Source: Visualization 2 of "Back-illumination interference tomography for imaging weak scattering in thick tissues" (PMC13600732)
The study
The authors introduce a label-free microscope (BIT) that lights thick tissue from the objective side. An LED is imaged on-axis beyond the focal plane, and light scattered back from there passes through the focal plane and is collected by a high-NA 40X water-immersion objective.

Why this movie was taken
To try BIT on blood in a living person. Superficial capillaries on the underside (ventral surface) of a human volunteer's tongue are filmed, with the tongue held steady by a suction cap on the objective. There is no stain or label. Illumination is 530 nm green, so grey levels combine absorption (haemoglobin absorbs green) and phase (refractive index) signals. Single greyscale panel showing a capillary loop. Videos were acquired at 200 frames per second (5 ms apart) with 1 ms exposure; no clock is printed, and the playback rate of this file is not stated. A white scale bar is at lower right; its length is not given in the text.

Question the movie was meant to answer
What can be seen of the blood passing through a capillary in unlabelled living tissue, and how do the objects in it look from frame to frame?

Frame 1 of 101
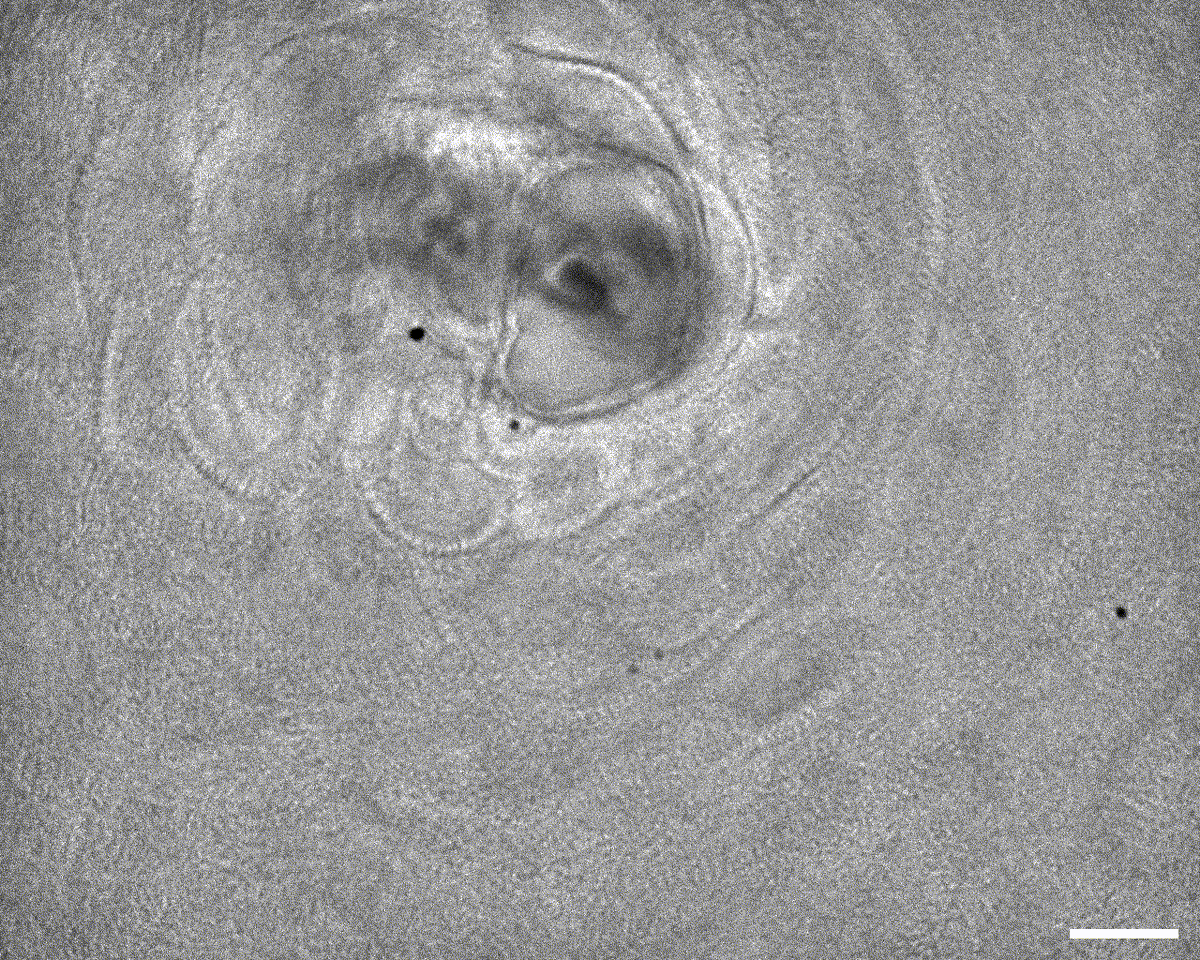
The system is a superficial capillary loop under the thin, stratified squamous lining of a living person's tongue. In such loops, endothelial tubes barely wider than a red cell normally carry blood up toward the epithelium and back down, so that oxygen and nutrients cross a short distance into the tissue. Red cells deform to pass, usually in single file, with plasma gaps between them and an occasional leukocyte or platelet. Nothing is stained: haemoglobin absorbs the green light, so red cells should look dark, while plasma, leukocytes and membranes must show mainly through differences in refractive index. Filming every 5 ms tests whether individual cells can be followed as they pass.

Here the loop seems to hold blood, since dark, diffuse patches lie inside a sharply bordered rounded profile and continue into a blurrier dark area beside it, probably a part of the vessel out of focus. The paler part of the profile holds less haemoglobin in the light path; whether it is plasma or surrounding tissue is unclear. Curved, nested lines around the loop are probably epithelial cell borders and connective tissue wrapping a papilla. No single red cell can be identified with confidence, and one frame cannot show flow. The tiny black specks are too sharply isolated in the tissue to read as blood cells.

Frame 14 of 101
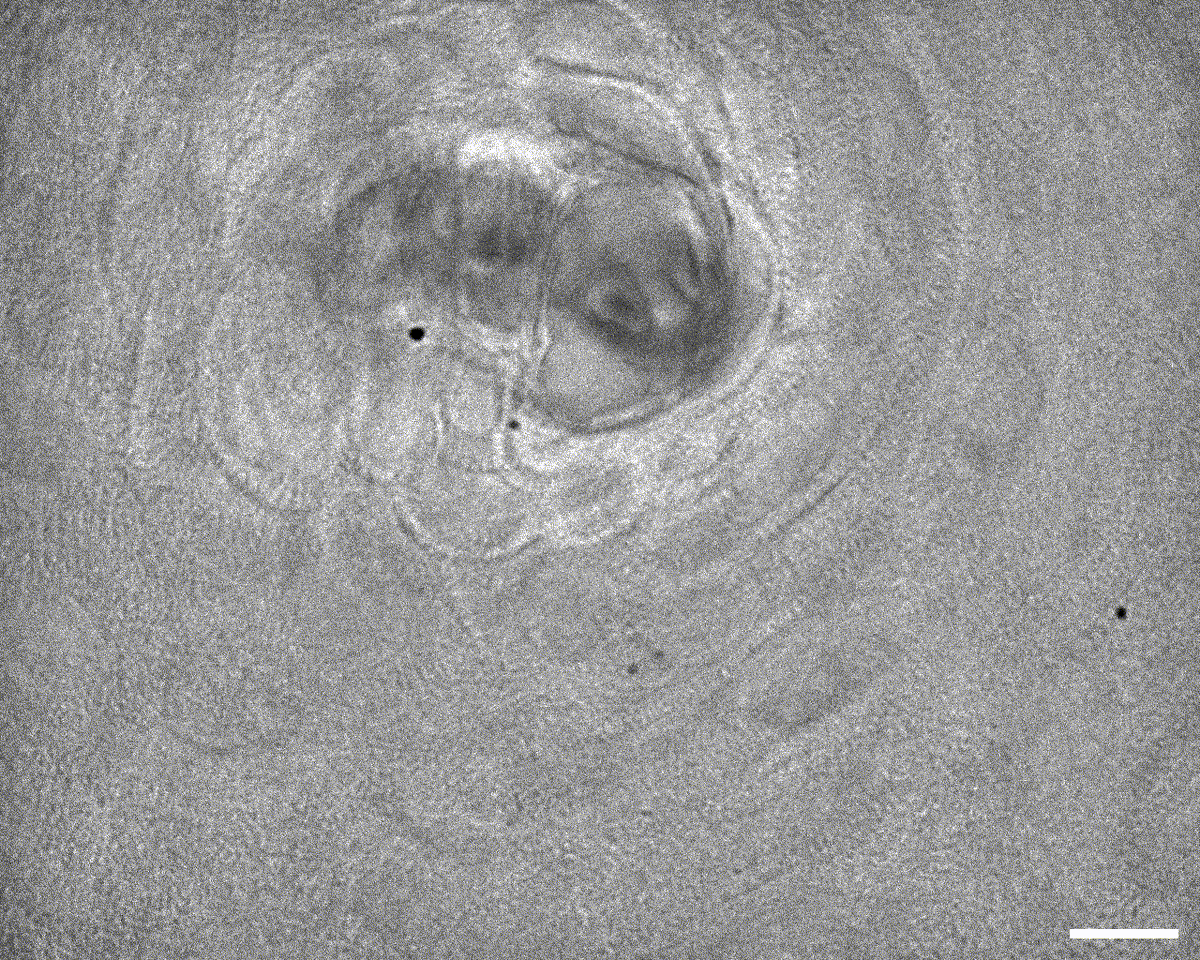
Blood is moving through the loop: over about 65 ms, if each frame is one acquisition, the dark contents are rearranged at every look while the surrounding borders keep their shape. Red cells are probably the main cause, since they absorb green light and bend it at their edges. Midway through the interval, two dark bodies with crisp, bright-rimmed edges lie pressed together, and later one dark, bright-rimmed disc appears, probably red cells briefly in focus; at most other moments only rings and smears remain, as cells turn, deform or leave focus. The pattern changes too much between views to follow one cell or give a flow direction.

The dark stream keeps to an arched band, and the pale pocket below it never fills, so that pocket is more likely tissue than plasma and the rounded border need not be the capillary wall.

Late in the interval the whole tissue slides, probably from tongue movement or pulse. One step is much larger than those around it, and the crisp disc is replaced by blur in that same step; a few acquisitions may be missing there, so 65 ms is a minimum. The black specks stay put, so they belong to the optics or camera, not the tissue as I wrote earlier.

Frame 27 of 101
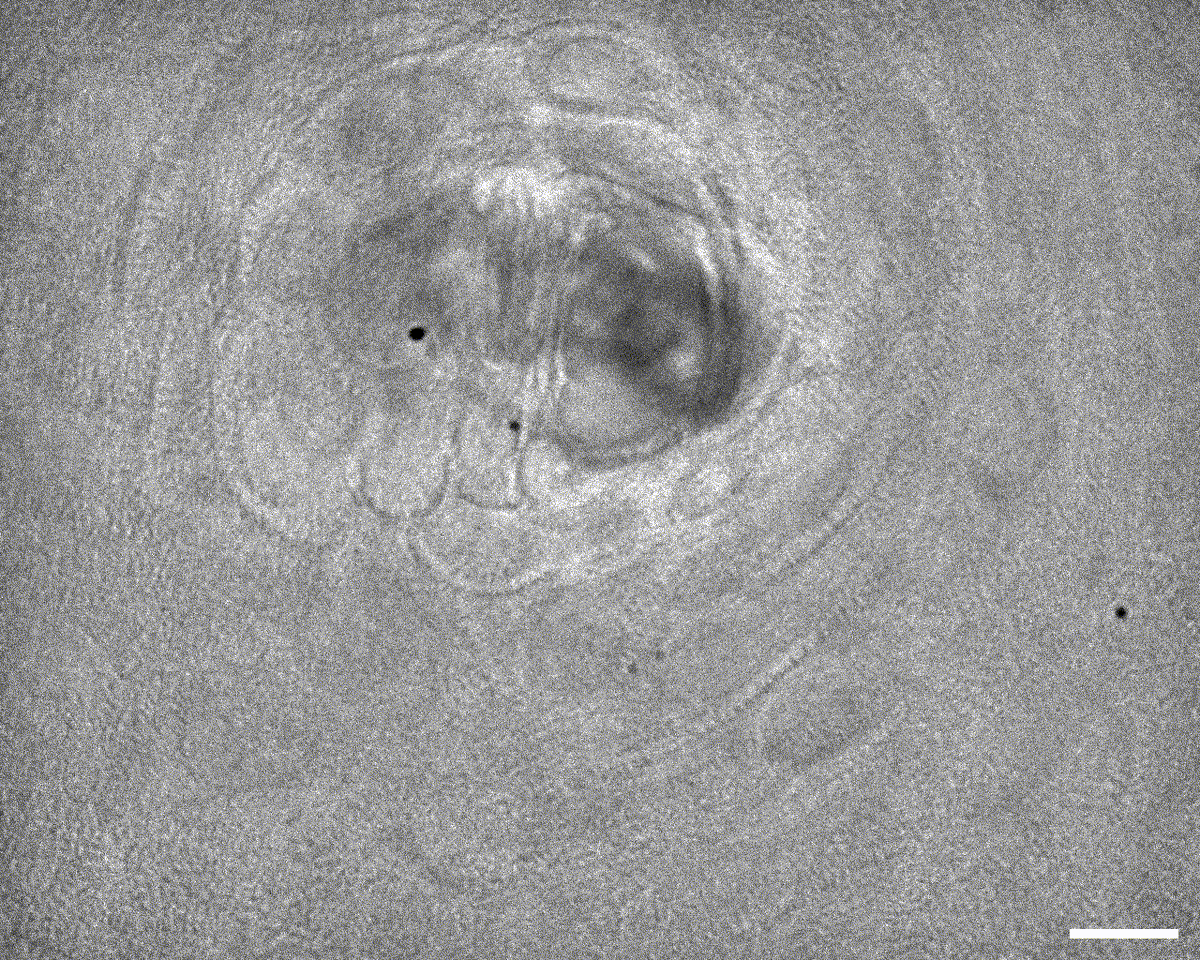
Red cells are now unevenly spread along the loop. Over about 35 ms, the limb farther from the rounded border loses much of its dark, haemoglobin-rich content, and a pale stretch opens where it meets the other limb, which grows darker. That imbalance appears while the tissue is nearly still, so it probably reflects crowded red cells in one segment and a plasma gap, or possibly a leukocyte, in the other. Capillaries elsewhere commonly carry such trains and gaps. Direction remains unclear, because no cell can be followed from one view to the next.

A short bright streak in the darker limb holds nearly the same place while the blood around it changes, so it is more likely a feature of the wall or overlying tissue than a passing cell. The pale pocket still never fills.

In the last 10 ms or so the tissue shifts and rounded outlines beside the loop sharpen, probably epithelial cell borders brought into focus by tongue movement or pulse. The limbs' final brightness is therefore less comparable.

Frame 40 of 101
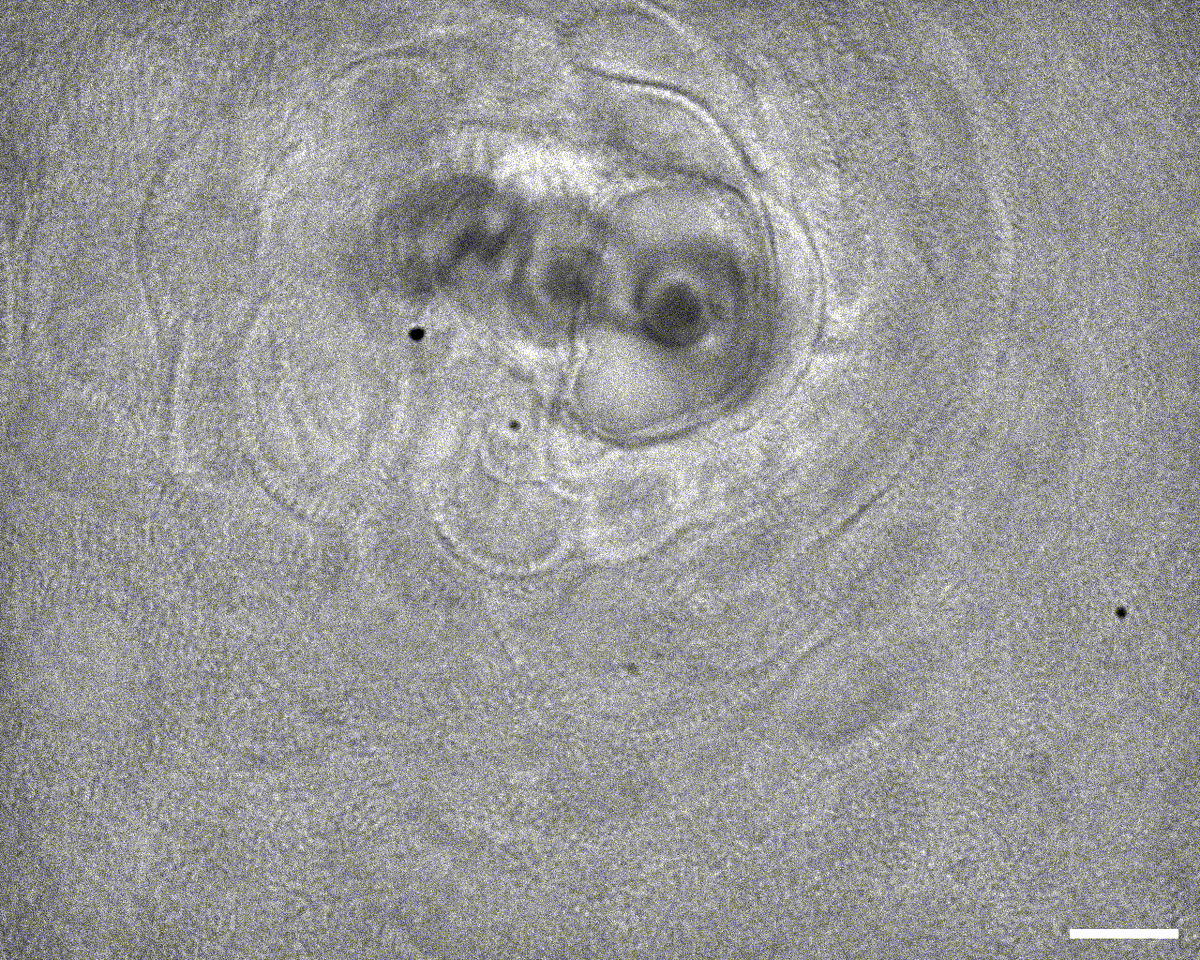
Red cells keep streaming through the loop, and their arrangement is renewed within about 10–15 ms. In the limb beside the rounded border, a dark core ringed by a bright halo gives way to a row of narrow, bright-edged bodies lying side by side, probably red cells seen edge-on in a close-packed train. A ringed core then returns in nearly the same place relative to the tissue and is still there at the end. That recurrence may mean the capillary bends toward or away from the lens here, so that successive cells look alike, though one cell slightly out of focus, or a cell pausing late on, is also possible.

The far limb regains dark, clumped contents, so its paleness was transient, as expected for a plasma gap. However, the tissue shifts and refocuses over the same last 10–20 ms, which could account for part of the darkening. Flow direction is still unresolved.

Pale tissue now shows on both sides of the dark stream inside the rounded border, strengthening the view that this border is not the capillary wall.

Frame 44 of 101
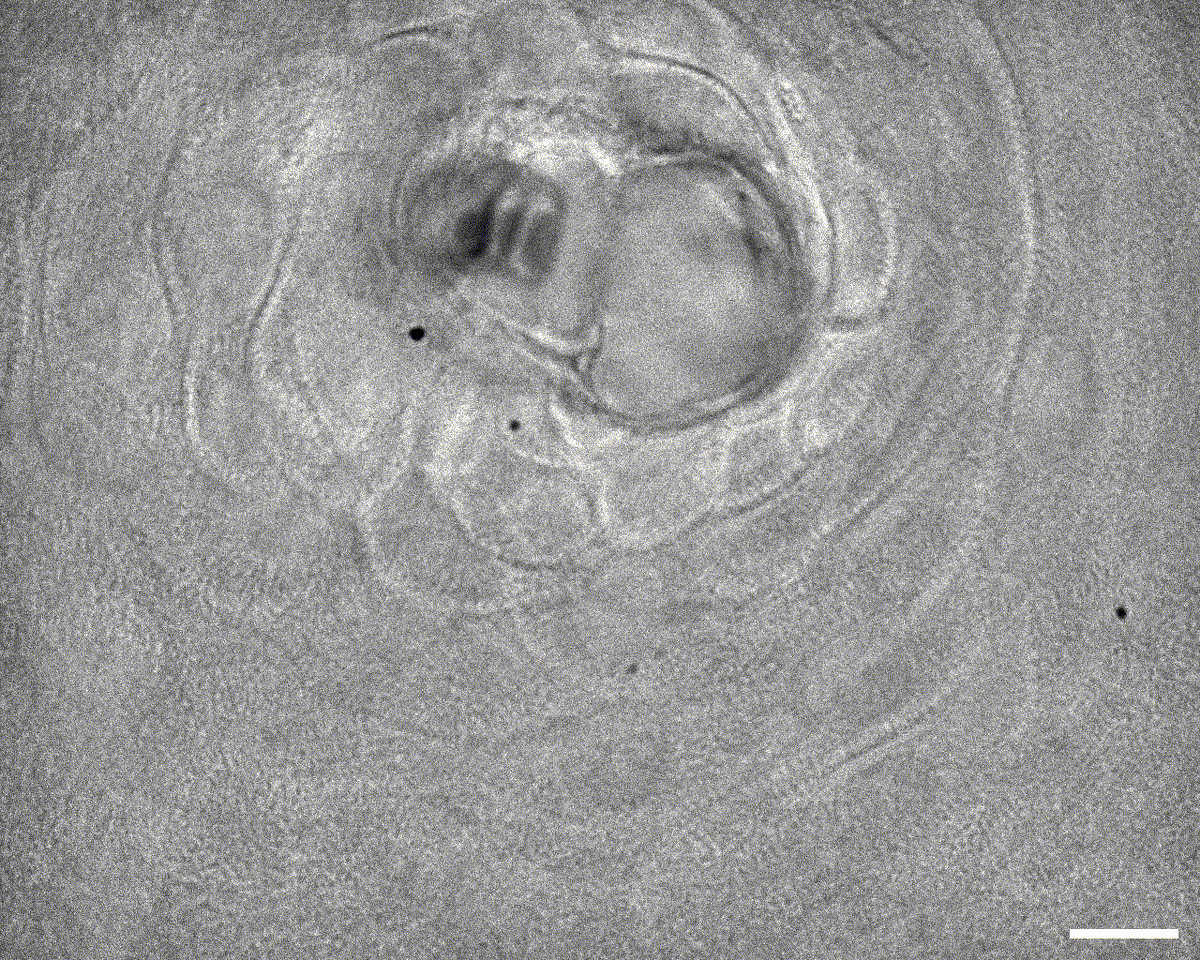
Red cells stream from the limb inside the rounded border, over the junction, into the far limb, which gives the flow direction missing from earlier notes. A ringed dark core leaves the rounded profile over about 20 ms, moving in fairly even steps of roughly half a scale bar per frame, with smaller bodies close behind. It runs opposite to the tissue's slide, so tissue motion cannot explain it, and the pause I suggested is unlikely.

As the group enters the far limb, the core and its followers become a row of narrow bars. These are probably the same red cells, changing appearance as they tilt or shift in focus along the curve.

Behind this last group the rounded profile is left pale, with almost no haemoglobin in its path. This is probably a plasma gap; a leukocyte could also follow, since elsewhere they open such gaps ahead of themselves, but none is identifiable. The emptied path shows no clear wall, so whether the pale pocket is tissue or plasma remains open.

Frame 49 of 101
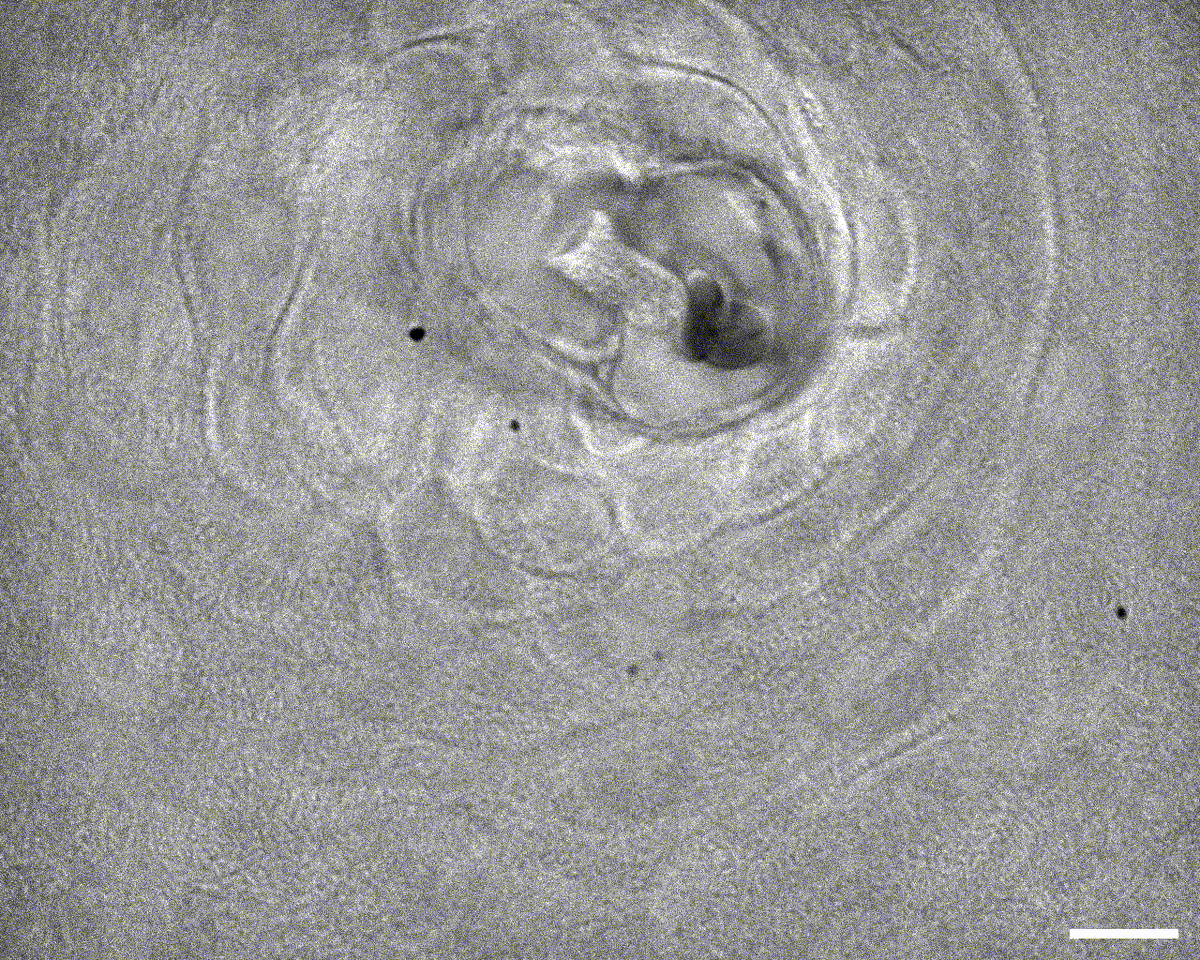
A leukocyte is now passing through the loop and probably setting the pace of the red cells behind it. A pale, finely granular body appears inside the rounded border, lacking haemoglobin's darkness and clearly longer than the nearby red cells. The texture suggests a granulocyte, probably a neutrophil, though no marker confirms this.

The cell turns end over end as it enters the bend. Its rounded end comes into focus first and then stays almost still for about 15 ms, while the opposite end, at first upstream and blurred, swings across and takes the lead toward the junction. The cell then stretches across as a long, angular body with the rounded end trailing. Pivoting in a curved, tight passage would do this, with the trailing half still rising into focus.

Ahead of it, a small lens-shaped body, about a third of a scale bar long, drifts through the plasma gap toward the junction. It is probably a platelet, though a red cell fragment or a cell edge is possible.

The preceding red cells left the far limb within one frame, leaving it pale ahead of the leukocyte, while dark red cells crowd behind, two ending sharply focused and overlapping at its rear. The same plasma gap ahead of a slightly slower leukocyte is reported in human oral mucosa [PMC10587353].

Both cell types now cross the pale pocket, so at least part is probably lumen, not tissue as I favoured earlier.

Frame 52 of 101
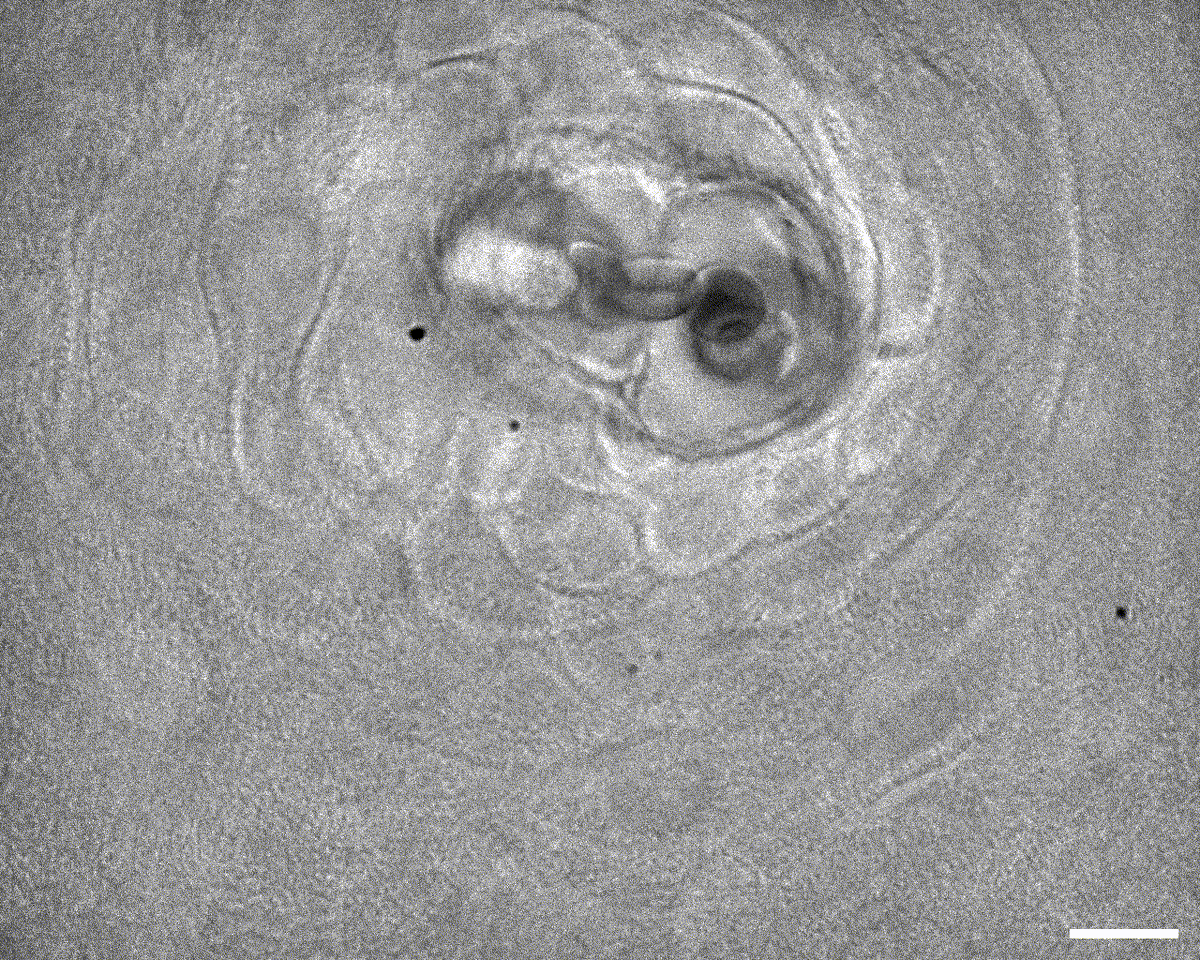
The leukocyte has cleared the bend and is travelling into the far limb, with red cells following as a train. Relative to the surrounding tissue, which slides the other way, its rounded rear advances roughly 0.3–0.5 scale bar per frame, so the earlier near-standstill was brief. Its length changes little, but its angular front rounds up and its granular texture blurs into a smooth bright body, probably because it is turning out of the focal plane; relaxation of the cell in a wider segment could contribute.

One red cell apparently stays against the leukocyte's rear throughout, supporting the idea that the leukocyte sets the pace. Behind it, overlapping red cells spread into a chain: one lies lengthwise as a narrow, double-edged body, consistent with a tilted, deformed biconcave disc. Further cells appear as rings at the train's back, probably rising into focus from a deeper upstream limb. The pale areas flanking the chain remain largely free of cells, so the flowing stream is much narrower than the rounded border.

